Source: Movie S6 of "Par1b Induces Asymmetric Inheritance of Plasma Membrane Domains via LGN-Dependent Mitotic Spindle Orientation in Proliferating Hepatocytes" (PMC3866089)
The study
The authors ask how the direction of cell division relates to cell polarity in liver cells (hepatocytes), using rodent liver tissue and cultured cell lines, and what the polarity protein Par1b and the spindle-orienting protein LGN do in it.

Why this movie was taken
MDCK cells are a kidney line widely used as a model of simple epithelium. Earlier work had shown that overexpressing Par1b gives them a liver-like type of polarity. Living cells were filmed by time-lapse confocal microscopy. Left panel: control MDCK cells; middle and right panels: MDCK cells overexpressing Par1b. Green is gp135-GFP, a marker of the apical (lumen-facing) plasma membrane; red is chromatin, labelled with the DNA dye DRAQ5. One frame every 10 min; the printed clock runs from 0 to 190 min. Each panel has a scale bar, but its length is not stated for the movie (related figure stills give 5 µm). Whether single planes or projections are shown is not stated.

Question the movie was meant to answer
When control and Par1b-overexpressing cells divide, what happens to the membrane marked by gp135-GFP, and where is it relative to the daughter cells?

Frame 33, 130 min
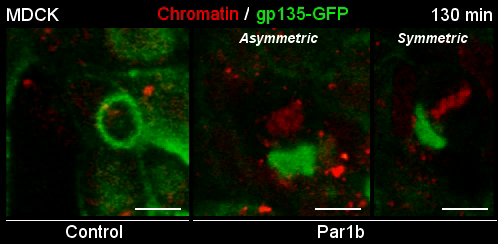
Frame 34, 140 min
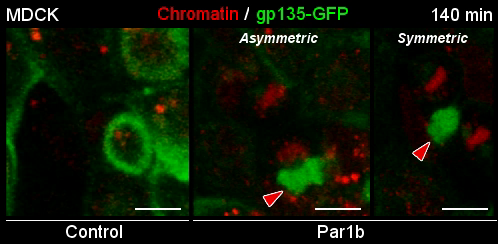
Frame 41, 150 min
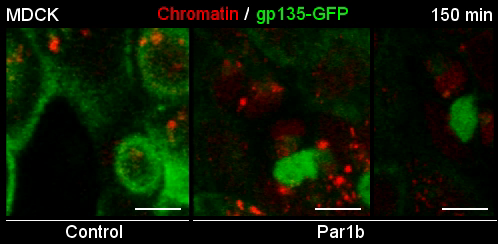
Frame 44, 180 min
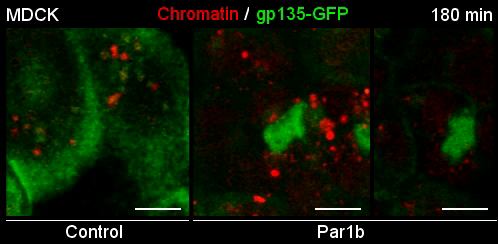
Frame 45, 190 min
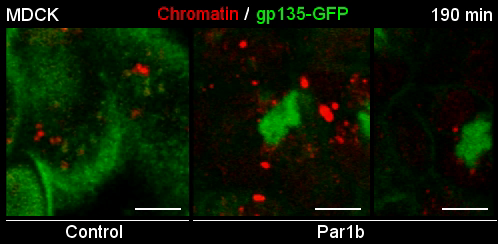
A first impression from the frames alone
The slit-like lumen becomes a broad sac at anaphase and stays that way. Seen: the gp135 domain is a narrow strip through 130 min, a compact oval at 140 min and a larger, wider domain at 150 min. It never returns to a strip by 190 min. By eye its area in section grows clearly, perhaps about twofold from 130 to 150 min. The notes explain the change of shape by furrow ingression, but a passing furrow alone need not leave a larger domain 50 min later. Inference: apical membrane may be delivered during cytokinesis, the lumen may swell, or a sheet-like lumen may have turned from edge-on to face-on. Established: Rab11-dependent delivery to the cytokinesis site helps form lumens in other MDCK cultures. A change of section remains a strong alternative.

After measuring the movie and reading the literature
Shared lumen turns from slit to sac
In the one filmed kidney cell whose two daughters both kept a lumen shared with a neighbour, the lumen's outline went from a thin slit to a broad sac and stayed broad for 50 minutes, but a change in the imaged slice could produce this and nothing shows that membrane was added.

The test that would decide this, lumen area and tilt in the recorded z-stack, cannot be run on the published movie. What follows rests on one cell.

The second Par1b cell in Movie S6 shares a flat gp135-positive lumen with a neighbour and divides so that both daughters keep it. The first reader saw the strip become a sac at anaphase and stay one, and suspected membrane delivery or swelling.

The lasting shape change is real: 65x13 px at 100 min, 49x20 at metaphase (130 min), 38x27 at anaphase (140 min), and 43-47 x 26-30 until 190 min. But widening begins before anaphase, and area to 150 min rises 1.3-1.4x, not twofold.

Two results weaken any link to division. Between 70 and 90 min, before chromosomes condense, the same lumen's outline broadened just as far and then returned to a strip. And lumens away from this division change area by up to about 30% in 20 min. What remains distinctive is that the late shape is compact rather than branched and lasts 50 min.

The signal argues against a burst of delivery: integrated gp135 averages 92 thousand at 100-130 min and is 97 at 140-150 min, while brightness falls. It later reaches 114, but the asymmetric Par1b cell's lumen also rises, by about 12%. Swelling gets no support: the domain is filled, core/rim 1.2-1.3, whereas hollow rings in the control panel measure 0.30-0.60.

What division does change is the number of cells around the lumen, from two to three, and the final outline has corners between them. I infer, without a test, that rounding and then the furrow gather the slit into a three-cell lumen (45%). A tilt from edge-on to face-on is nearly as likely (40%). In the asymmetric Par1b cell the lumen keeps its outline, but it was already broad, so this is a weak control.

No clear repeat exists. The one other symmetric division, WIF-B9 in S4 and S9, apparently the same cell, has a lumen mostly larger after mitosis than during it, but no larger than before, with erratic values.

The paper draws both daughters sharing a lumen in Fig 7 and counts such divisions in Fig S4C; Fig S4B omits this cell, and lumen shape is not in the passages I read. Live stacks were recorded. Known MDCK lumen geometry makes a reshaped three-cell lumen unsurprising. This is a single case of low interest, worth reopening only with the original stacks.

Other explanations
1. Tilt or focal change of a sheet-like lumen (about 40%; nearly equal to the best reading). For: reversible broadening at 70->90 min; signal tripled 80->90 min; filled disc; brightness falls as width grows; frame correlation low at 120->130 (0.66) and 130->140 min (0.44), 0.72-0.94 at other steps from 80 min (mitosis and drawings contribute). Against: the broad shape lasts 50 min and is compact, not branched. Would need the stack.
2. Apical membrane delivery in cytokinesis (about 10% as main cause). For: signal +24% and area 1.55x late. Against: no signal rise at 130-150 min; the asymmetric control also rises, 128-132 at 120-140 to 139-152 at 150-190 min, about +12%, so at most part of the late rise is special. Rab11 not labelled.
3. Fluid swelling (about 5%). Core/rim is 1.2-1.3. Positive control now run: hollow rings in the control panel give 0.30-0.60 (rim defined slightly differently). Microvilli or the open pinhole could still hide a small cavity.
4. Saturation or spliced frames: not supported.

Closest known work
Nearest, PMC8460836 (opened in passages): MDCK spheroid lumen shape follows cell geometry and preferred apical area more than pressure; small lumens are irregular; apical area per cell changes only modestly with cell number; Rab11a-GFP overexpression enlarges the apical domain. Same: MDCK, shape depends on the cells sharing the lumen. Left as new: following one existing lumen through one division in a Par1b monolayer, n = 1.
PMC4822036 (opened in passages): podocalyxin vesicles reach the cytokinesis site and open a new lumen after telophase. Same marker and cell line; differs in that the lumen is made anew, not inherited.
PMC3866089 (opened, source): lumen sharing by both daughters drawn and counted, not its shape.
Openings only, not read: PMC4976216, PMC7062744 (new lumens at midbody or bridge); PMC4696517 (mitotic MDCK cells push outward); PMC4610218 (division in vessels).

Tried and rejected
Three area thresholds; integrated signal with drawings filled or removed; rim/core for a hollow lumen, with control rings as positive control; 20-min changes in lumens away from this division; shift-correlation for focus (confounded by mitosis and drawings); WIF-B9 dark-lumen area (unstable segmentation). Counting S4 and S9 as two repeats was rejected. HepG2 movies were viewed in 14-16 sampled frames each, not measured. The first submission put reshaping at 55%; a check lowered it to 45%.

